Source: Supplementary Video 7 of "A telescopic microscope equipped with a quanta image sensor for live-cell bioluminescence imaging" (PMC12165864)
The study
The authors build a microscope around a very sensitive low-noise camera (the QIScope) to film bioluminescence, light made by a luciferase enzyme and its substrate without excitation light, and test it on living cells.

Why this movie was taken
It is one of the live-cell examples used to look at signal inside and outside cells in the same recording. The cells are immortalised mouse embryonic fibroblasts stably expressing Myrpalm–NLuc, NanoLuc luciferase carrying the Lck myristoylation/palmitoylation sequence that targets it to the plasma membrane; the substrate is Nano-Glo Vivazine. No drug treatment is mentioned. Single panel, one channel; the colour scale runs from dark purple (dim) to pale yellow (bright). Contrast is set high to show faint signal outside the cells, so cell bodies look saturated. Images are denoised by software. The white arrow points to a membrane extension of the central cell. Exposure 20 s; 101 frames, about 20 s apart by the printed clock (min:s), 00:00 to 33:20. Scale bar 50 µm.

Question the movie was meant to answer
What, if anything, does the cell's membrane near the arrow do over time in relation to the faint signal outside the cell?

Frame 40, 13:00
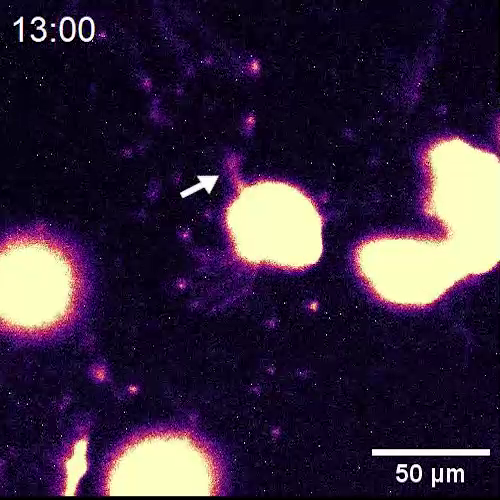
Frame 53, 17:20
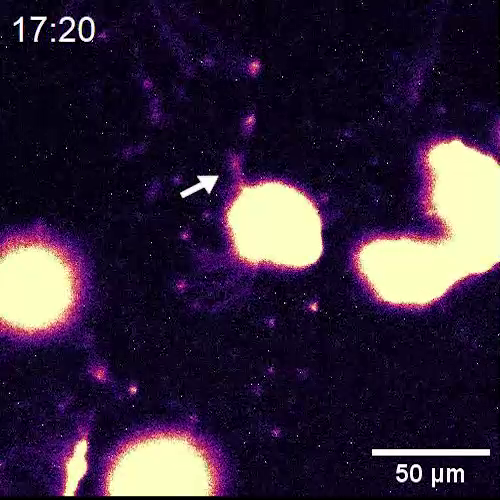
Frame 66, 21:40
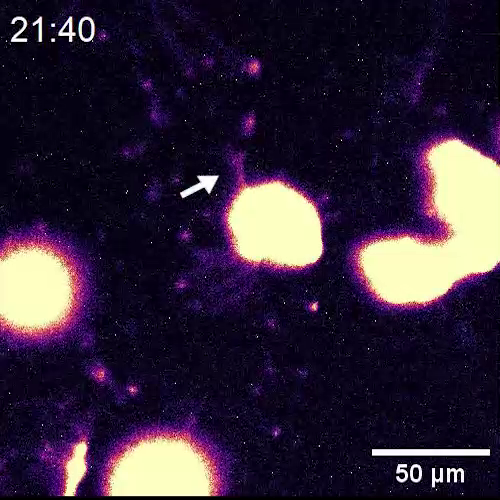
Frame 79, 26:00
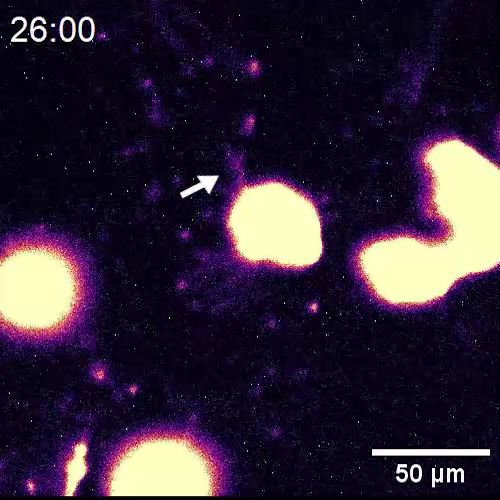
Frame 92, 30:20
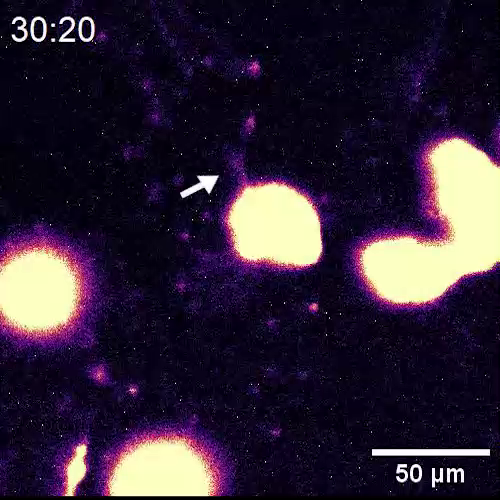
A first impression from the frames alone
One flank bulges repeatedly and then appears to release a compact piece of membrane. Seen: a side bulge grows from about 18:20, has a compact tip at 20:40 and fades. A second one forms at 23:00–24:20. Signal then spreads outward, and by 25:40–26:00 a compact punctum lies about 16 µm from the cell. It moves on a few micrometres to the field edge and is gone by 27:20. Almost all other puncta are immobile, so this one is free or loosely tethered. Inference: repeated attempts at one site followed by a release could reflect a weak patch of cortex, such as blebbing that ends in large-vesicle shedding. A vesicle passing by, or a tether too dim to see, is not excluded.

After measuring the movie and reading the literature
Cell edge protrudes twice, then perhaps sheds membrane
One fibroblast pushes out its side twice in about seven minutes, and after the second push a small bright piece of membrane lies about 14 micrometres away and drifts out of view, but the movie cannot show whether it was cut free or still hung on a faint thread.

The piece may not have been cut free: that is the main limit. The pixel event itself is real, and it is one event on one of about six cells in the field.

The slender fibroblast at the lower left has a quiet left flank until about frame 55 (18:00). It pushes out a protrusion with a compact tip at frame 63, which dissolves into a faint fan by frame 68. A second protrusion grows at the same flank height at frames 69–74. Its signal slides about 8 µm down the flank, spreads outward, and by frame 78 is a compact spot about 14 µm from the cell. The spot was not there before. These are the strongest transients outside cells in the field, up to about 165 display units against an SD of about 4.

Two details need correcting. The spot leaves the field across the lower border rather than vanishing, and it departs about 8 µm from the bulge site.

Origin from this cell is likely: signal is continuous from the flank outward, and nothing comparable is seen in the border zones beforehand. A fast arrival between 20-second frames is not excluded. Motion afterwards is real: steps of 1.1–3.6 px against at most 0.8 px for eight immobile puncta.

Severing is not established. The bridge signal falls to background by frame 81, but known faint fibres stand only about 0–16 units above background, close to the baseline wander. The movement is slower than the free particle of Video 5, which I measured at 2.6–5.1 µm net per 20 s, against 0.5–1.5 µm here. That favours a bound or tethered piece without proving it.

Blebbing is not the best reading. The shapes are fan-like, cycles last minutes, and the bright fold moves sideways; the cell's upper lamella also fades more than two other dim structures. A ruffling edge that casts off its tip fits (40%); a tip still on a dim thread is nearly as likely (33%). The cell's saturated area shows no step at the supposed release, which gives shedding no support. Cause and mechanism are untested.

None of five other movies repeats it, but none is a fair test. In the passages and figures viewed, the paper uses this movie only for the central cell touching a surface vesicle. Fibroblasts releasing large membrane bodies by retraction is known, as is tearing of membrane during lamellipodial movement. What is left is a single, edge-of-frame example of a known kind.

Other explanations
1) Still tethered: tip of a very thin extension, or a piece pulled by a cell below the field (about 33%, raised after the sensitivity control). For: slow, nearly straight motion; slight residual bridge at fr 79–80; thread detection limit poor. Against: no bridge above background at fr 81; cell-facing side no brighter than the far side.
2) Pressure-driven blebbing ending in shedding, the first reader's idea (about 10%). For: two bulges at one flank height. Against: fan-shaped collapse, departure 8 µm away, slow cycles (bleb timing is established knowledge).
3) Passing vesicle (about 14%). For: 20 s frames could hide a fast arrival; free particles exist in Video 5. Against: flank bulges precede it and signal spreads from the flank first.
Motion does not decide well between free and bound: I retracked the Video 5 particle by peak position at 0.43 µm/s step speed and 2.6–5.1 µm net per 20 s, below the paper's 1.3 µm/s. The present piece (0.5–1.5 µm per 20 s) is about 2–10 times slower in net displacement, which favours bound or tethered but does not exclude a larger, slow free body.
4) Denoising or compression artefact (about 3%). Jumps at fr 30/31, 60/61, 90/91; none falls at 71–82; amplitude up to about 165 against SD 4. The double shapes at fr 77–78 may be motion within one exposure.

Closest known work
Nearest: PMC11906356 (opened in passages): normal cells including MEFs release large membrane-bound bodies by one retraction event, a nanotube to the cell being severed. Same: MEFs, large piece away from the cell, possible thin connection. Differs: about 10 µm average, organelle-filled, left behind by retraction. Left as new: only the sequence of two lateral protrusions before an outward-moving piece of 2–4 µm, in one cell, with severing unproven.
PMC6750930 (opened in passages): particles torn off during projection and retraction of filopodia and lamellipodia, and it cites larger particles from migrating fibroblasts. Differs: about 30 nm, macrophages.
PMC10753850 (opened in passages): commentary linking blebs to ectosomes and large oncosomes.
PMC4484459 (abstract only): 1–10 µm large oncosomes from blebs in cancer cells.
PMC12165864 (source, passages): free Myrpalm EV of about 2 µm, without its release.

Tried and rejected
Mass balance between bulge and punctum: rejected, display clipped and uncalibrated. Cell shrinkage at release: saturated area falls steadily (779 to 531 px) with no step at fr 76–80; this gives no support for shedding. Tether test by profiles: positive control shows it is too insensitive to prove severing; the background SD printed in that control (21) is invalid because the boxes overlap bright objects, and the 'arrow ext' control is saturated cell and was discarded. An earlier statement that the piece is far slower than free vesicles was softened after retracking Video 5. Fits at guessed punctum coordinates failed and were replaced by peak detection. Extended Data Fig. 7 does not show the area beyond the border.

